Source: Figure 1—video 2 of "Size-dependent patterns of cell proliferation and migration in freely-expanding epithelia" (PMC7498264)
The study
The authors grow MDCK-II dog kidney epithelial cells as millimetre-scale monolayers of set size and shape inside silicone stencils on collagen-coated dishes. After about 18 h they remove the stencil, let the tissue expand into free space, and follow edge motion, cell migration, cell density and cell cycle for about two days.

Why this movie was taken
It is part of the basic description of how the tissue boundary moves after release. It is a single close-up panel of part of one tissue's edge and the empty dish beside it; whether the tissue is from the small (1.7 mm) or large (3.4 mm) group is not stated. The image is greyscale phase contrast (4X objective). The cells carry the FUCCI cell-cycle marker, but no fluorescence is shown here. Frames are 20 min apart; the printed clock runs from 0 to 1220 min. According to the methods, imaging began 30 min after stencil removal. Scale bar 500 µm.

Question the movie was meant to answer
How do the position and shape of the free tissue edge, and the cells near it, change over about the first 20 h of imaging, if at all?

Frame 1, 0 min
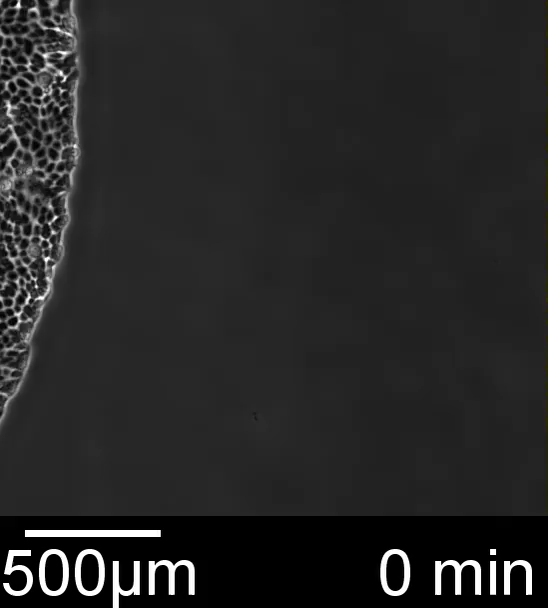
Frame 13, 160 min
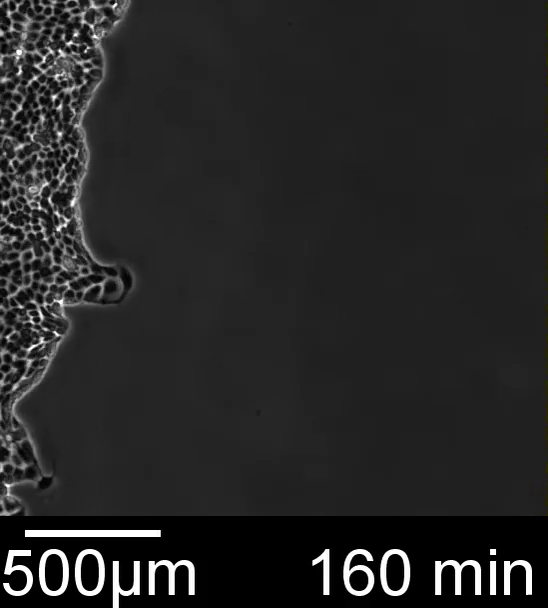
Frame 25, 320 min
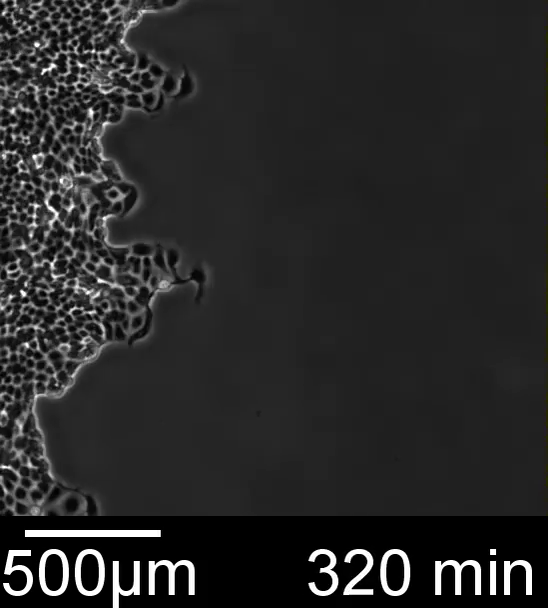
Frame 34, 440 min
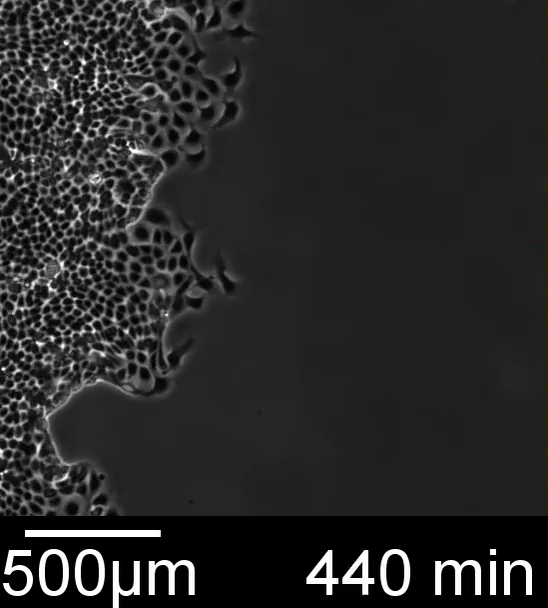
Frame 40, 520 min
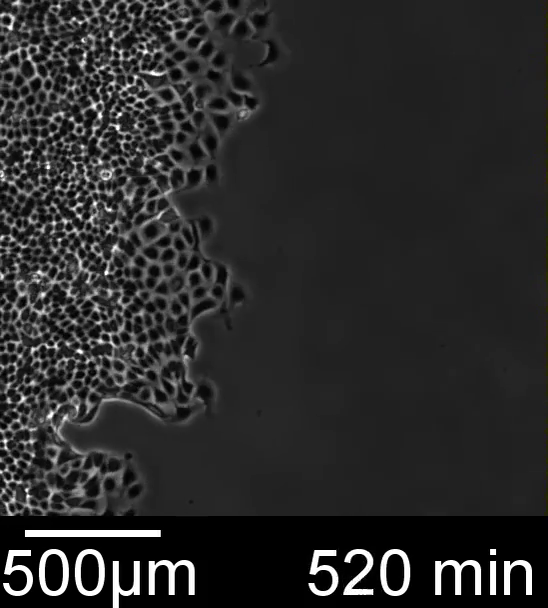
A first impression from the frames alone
Interior flows outward before the smooth margin moves, compressing the border strip. A ring-like body in the sheet is recognisable from 0 min and moves outward steadily, by roughly 45-50 µm by 160 min (about 18 µm/h, half-value scale bar). The margin at the same height scarcely moves. Their separation falls from roughly 120 to 80 µm, mostly by 160 min, then stays nearly constant to about 260 min. Cells in between look smaller, and the notes count most of the density rise in a fixed strip by 160 min. A leader-pull picture predicts that the strip behind the edge stretches first; here it shortens. Inference: interior cells are already polarised or pressing outward while the leaderless margin, perhaps under cable tension, acts as a barrier. Cells may also be draining sideways toward the oldest finger. The separation is relative, so stage drift cannot produce it. Distances are read from contact sheets, with an error of several µm.

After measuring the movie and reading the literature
Cells briefly outpace one slow tissue edge stretch
In one roughly 230 µm stretch of one tissue edge, cells about 80-130 µm behind a smooth margin moved outward about twice as fast as the margin for the first 160 minutes, shortening the strip between, but this was not the rule at slow edges elsewhere in that tissue or in two others.

Two tests that the interpretation needs could not be run: motion before the stencil was lifted was not filmed, and no force, actin or polarity was imaged. A third, repetition, came out against it as a general claim.

The observation itself holds. One ring-like body moves about 50 µm outward in 160 min while the edge beside it gains about 17 µm; the gap falls from about 134 to 101 µm. A point carried by the measured flow stays within about 2 px of it, so it rides with its neighbours. Over the smooth stretch, outward speed rises from about 9 µm/h at the margin to 17 µm/h some 80 µm in, then becomes flat after 160 min. Seven of 18 blocks along the edge show a clear inward rise, spanning about 230 µm. The strip shortened radially by about 20-30% in 3 of 4 blocks, but lateral strain was mixed and cell counts near the edge did not rise. After about 220 min the gap reopened.

Some results count against a special role for leaderless margin. The lowest part of the smooth stretch has almost no gradient. Flow also rises inward behind the top bulge at 60-120 min, and mildly behind the main finger in the first hour, before that finger's profile reverses.

The close-up is the right flank of video 1's large tissue, and its printed bar is off about twofold. Elsewhere, cells 60-150 µm in outran a slow edge in 7 of 27 sectors of that tissue, 1 of 4 of a small one and 3 of 14 of a 1:1 tissue. The method is coarse but does see the known case.

What marks this field is flow that scarcely depends on the edge: 6.5-11.8 px/h in all 18 blocks while edge speed varies from 1.9 to 31. It runs deep, matched by 2 of 48 other sectors, and is already present 180-300 µm in during the first 20 min, too deep for the paper's 90 µm/h wave. I infer that a patch of collective motion, probably already under way, met an edge of uneven speed, and lagging segments were crowded radially for a while. Draining toward fingers adds later.

The paper averages around the tissue and reports an edge-first wave. The nearest work shows patchy follower activity behind a still MDCK margin, with tension behind future leaders (PMC6110746). What is left is one local, modest example of known sheet heterogeneity.

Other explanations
1. General rule, interior before margin wherever leaderless: about 5%. Fails in 20 of 27, 3 of 4 and 11 of 14 slow sectors, and a similar rise occurs behind the top bulge.
2. Release response near the edge with a pinned margin: about 20%. For: intervals picked for slow edge show 30-90 µm flow of 9.5-10.5 µm/h against edge 4-6 in the large tissue, and small tissue 12-17 against 2-3. Against: that selection regresses to the mean and it disappears in the large tissue when sectors are picked by total displacement; depth of flow in the first interval.
3. Cable tension as barrier: can coexist; bright concave margin fits, but a halo is not actin. Untested.
4. Sideways draining to the oldest finger as the main cause: about 10%. Divergence is positive only after about 80 min, while the inner-near gap is largest at 20-60 min.
5. Artefact (drift, sliding body, halo, focus change near 200 min): below 5%.

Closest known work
Nearest: PMC6110746 (passages opened). MDCK after barrier removal: cells 2-6 layers behind future leaders show raised traction and tensile stress before leaders appear. Same: patchy follower activity behind a still margin decides local events. Differs: tension behind future leaders. Left as new: kinematic radial shortening behind a lagging segment, in one stretch.
PMC7498264 (source, opened): average edge-first inward wave.
PMC13404738 (passages opened): growth-driven compression from the rear pushes front cells in epicardial gap closure, contrasted with MDCK; different cells and time scale.
PMC7235313, PMC5990758 (abstract openings only): polarity starts at the leading edge; velocity waves travel backwards.
PMC5379206 (one passage opened): not informative.

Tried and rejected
Drift, sliding of the body and wrong scale were tested. A first pass selecting slow intervals one by one made the effect look general; selecting by total edge displacement removed it in the large tissue, so I do not rely on it. Whole-tissue translation: cosine terms of the angular fit are 0.1-1.6 µm/h in the large tissue, too small. My first wording tied the pattern to leaderless margin; the top bulge counts against that. Cell counts gave no clear density rise. Searches found no direct report, but cover only titles and abstracts of open papers.

